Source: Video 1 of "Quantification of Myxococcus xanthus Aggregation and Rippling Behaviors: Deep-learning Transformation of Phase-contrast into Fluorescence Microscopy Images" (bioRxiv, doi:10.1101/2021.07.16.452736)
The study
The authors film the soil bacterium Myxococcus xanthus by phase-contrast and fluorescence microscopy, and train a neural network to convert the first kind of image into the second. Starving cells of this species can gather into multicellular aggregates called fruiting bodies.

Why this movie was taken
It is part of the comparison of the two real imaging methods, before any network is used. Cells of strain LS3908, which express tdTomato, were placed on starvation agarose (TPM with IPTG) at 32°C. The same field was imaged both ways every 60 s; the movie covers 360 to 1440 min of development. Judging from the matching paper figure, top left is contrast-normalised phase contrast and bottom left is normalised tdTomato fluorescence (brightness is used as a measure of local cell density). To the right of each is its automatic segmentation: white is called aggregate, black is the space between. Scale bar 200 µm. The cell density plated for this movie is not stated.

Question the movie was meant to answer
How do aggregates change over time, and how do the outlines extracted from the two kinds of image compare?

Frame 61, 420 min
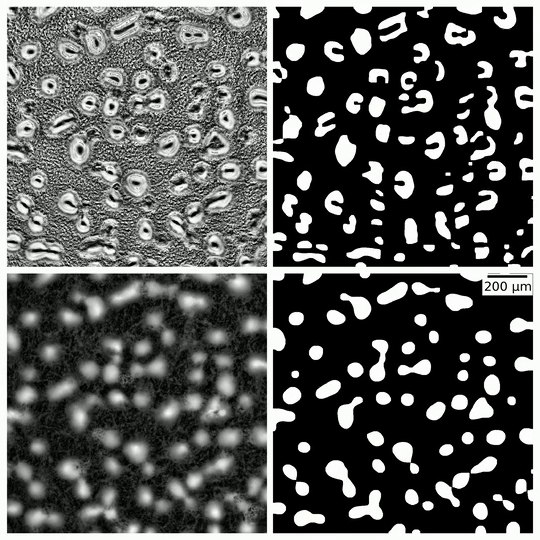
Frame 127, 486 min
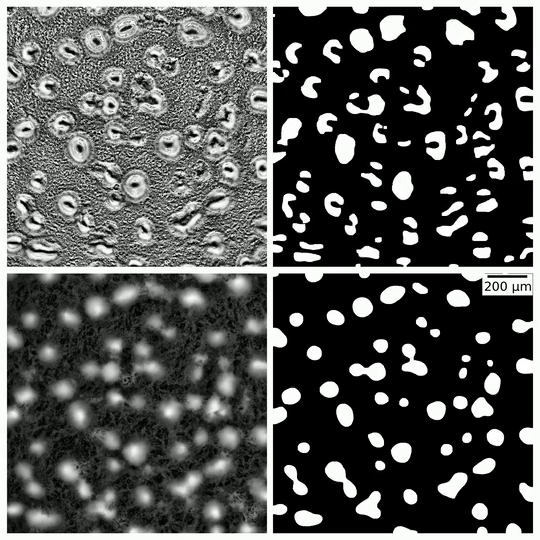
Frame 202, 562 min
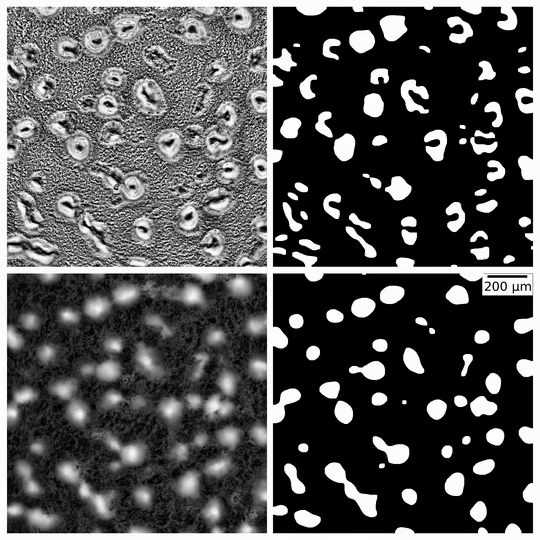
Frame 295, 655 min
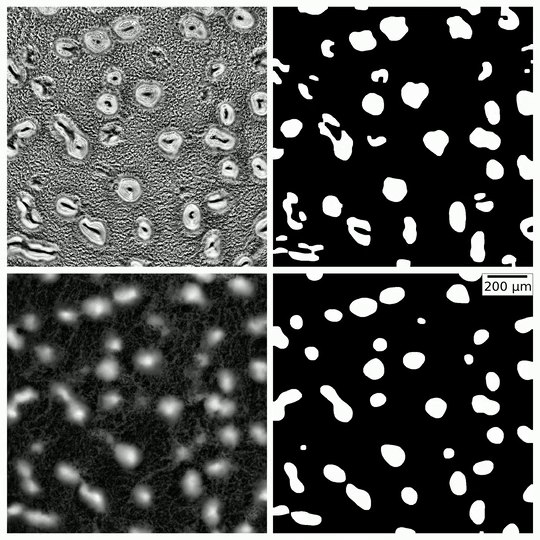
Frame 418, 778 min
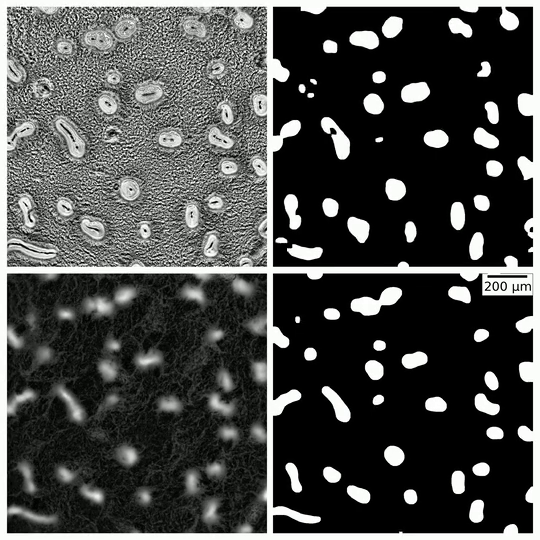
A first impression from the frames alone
A speckled core and broken rim in phase often precede loss of a mound, but can be reversed by fusion. Seen: several doomed mounds change from a smooth bright rim with one dark core to a ragged, speckled patch while tdTomato still outlines them. The left-of-centre mound loses its tdTomato outline by about 810 min and the upper-left one by about 864 min. The two mounds above centre also look ragged at about 483-513 min, but after fusing they regain a smooth rim and survive. Inference: the speckled state may be a loosened, remodelling mound that either disperses or is rescued by merging. The notes treat loss mainly by size, so this could add a state-based predictor. Low thickness alone could produce the same look.

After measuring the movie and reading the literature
Ragged mounds usually vanish; size predicts it too
In one movie of starving Myxococcus, 12 of the 25 mounds that vanished first turned from a bright ring into a dark ragged patch one to four hours earlier, but mound size alone already separated those that vanished from those that lasted, and the ragged look is probably just a mound getting thin.

Starving Myxococcus xanthus cells gather into mounds, and many small ones later vanish. The reader saw doomed mounds turn from a bright ring into a ragged dark patch while red fluorescence still outlined them.

The tests that could show a new state, raw brightness or thickness through time and cell tracks, cannot be run on this video, and the main test available came out against the claim: in this movie, size already separates the mounds that vanish from those that stay (AUC 0.99-1.00 at nine times). At 600 min, 15 doomed mounds were at most 210 pixels and 17 survivors at least 228, near the published 5,000 square micrometres.

The visual change is real. Of 25 losses away from the border, 12 went from bright to ragged 66-254 min beforehand, 9 were dark when first scored, and 4 kept a rim and shrank, vanishing at 964-1192 min. Of 18 survivors, one became ragged. So the described sequence covers about half of the losses.

The look may say something about when. Phase brightness improved prediction of loss within four hours at 3 of 8 times tested, and correlated with time to loss beyond size and brightness at 1 of 5. Among seven doomed mounds of similar area, three dimmed early and four stayed bright; phase separated them from 570 min, equalised fluorescence only from 660. This is too few to establish two routes. Two of the three dim mounds brightened again before vanishing, and two of the four bright ones dipped and recovered.

Fusion is not a general rescue. One small pair recovered; two failed. The partner in the successful pair was already above the size cut before fusing.

What is the ragged state? Probably a thin mound. In the paper's Figure 1, apparently this field near 740 min, ragged mounds are faint in raw phase and raw fluorescence, while small smooth mounds are bright in both. That is one time point judged by eye; departure of cells is inferred.

The paper already ties this look to instability and boxes one of these mounds in Figure 3. It calls them immature, whereas 12 here were bright-rimmed earlier. It does not follow their fate in what I read. Video 2 is too coarse to repeat the test, and the most relevant earlier study of image features and fate could not be opened. The result is largely ordinary, with a small, unreplicated lead on timing.

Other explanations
1. Raggedness is a distinct loosened state that decides fate beyond size and thickness (about 10%). For: the 3 v 4 similar-sized mounds, where phase separates about 90 min before equalised tdTomato. Against: area alone separates fate; the ragged ones are faint in raw fluorescence at the one time printed; equalised tdTomato is non-linear, so an earlier brightness fall could be hidden.
2. Fusion rescues the ragged state. Count: 1 small-pair rescue (20+26) against 2 failures (30 into 24 at 546, lost 698; 59 into 61 at 408, lost 472). Mound 26 was already 295-321 px at 430-470 min, above the size cut, before it fused. Four other ragged mounds (44, 57, 62, 80) were absorbed by neighbours. Size is the simpler account (about 85%).
3. Display artefact alone (about 5%). Against: same-frame neighbours stay bright, and the dark patches are present in raw phase.
4. 'Immature' mounds still being built, the paper's word (about 10% as the general account). Fits at most the 9 first seen dark; 12 were bright-rimmed earlier.

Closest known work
Nearest opened: the source preprint (10.1101/2021.07.16.452736; journal version PMC8468851 not opened). Same: ill-defined boundary and dark spots tied to instability, same mound boxed. Differs: one time point, no fate followed.
PMC10654071, mSystems 2023 (opened, passages). Same: small mounds disperse, size is the best-known separator, stable threshold about 5,000 um2, cells leave unstable mounds. Differs: no phase-texture predictor in the passages read.
Requested, not available: PMC3078403 (Xie 2011, image features and fate), PMC4166949 (Bahar 2014), PMC3187374 (Zhang 2011). Xie 2011 may already have tested intensity or texture, so novelty beyond the source is unresolved.
Left as possibly new: only the followed sequence with lead times (12 of 25) and the two-route contrast (3 v 4 mounds).

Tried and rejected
'Texture predicts eventual loss beyond size': rejected on available data, with low power because area is at ceiling. 'Fusion rescues ragged mounds' as a rule: 1 for, 2 against. Two cleanly separate routes: weakened, since 21 and 36 re-brightened and 10 and 16 dipped and recovered. Fragment counts were not better than mean phase. First script gave no output, rewritten. First crop of the left-of-centre mound missed it; replaced by track 36. My first draft gave the smallest survivor at 600 min as 236 px; the check gives 228.

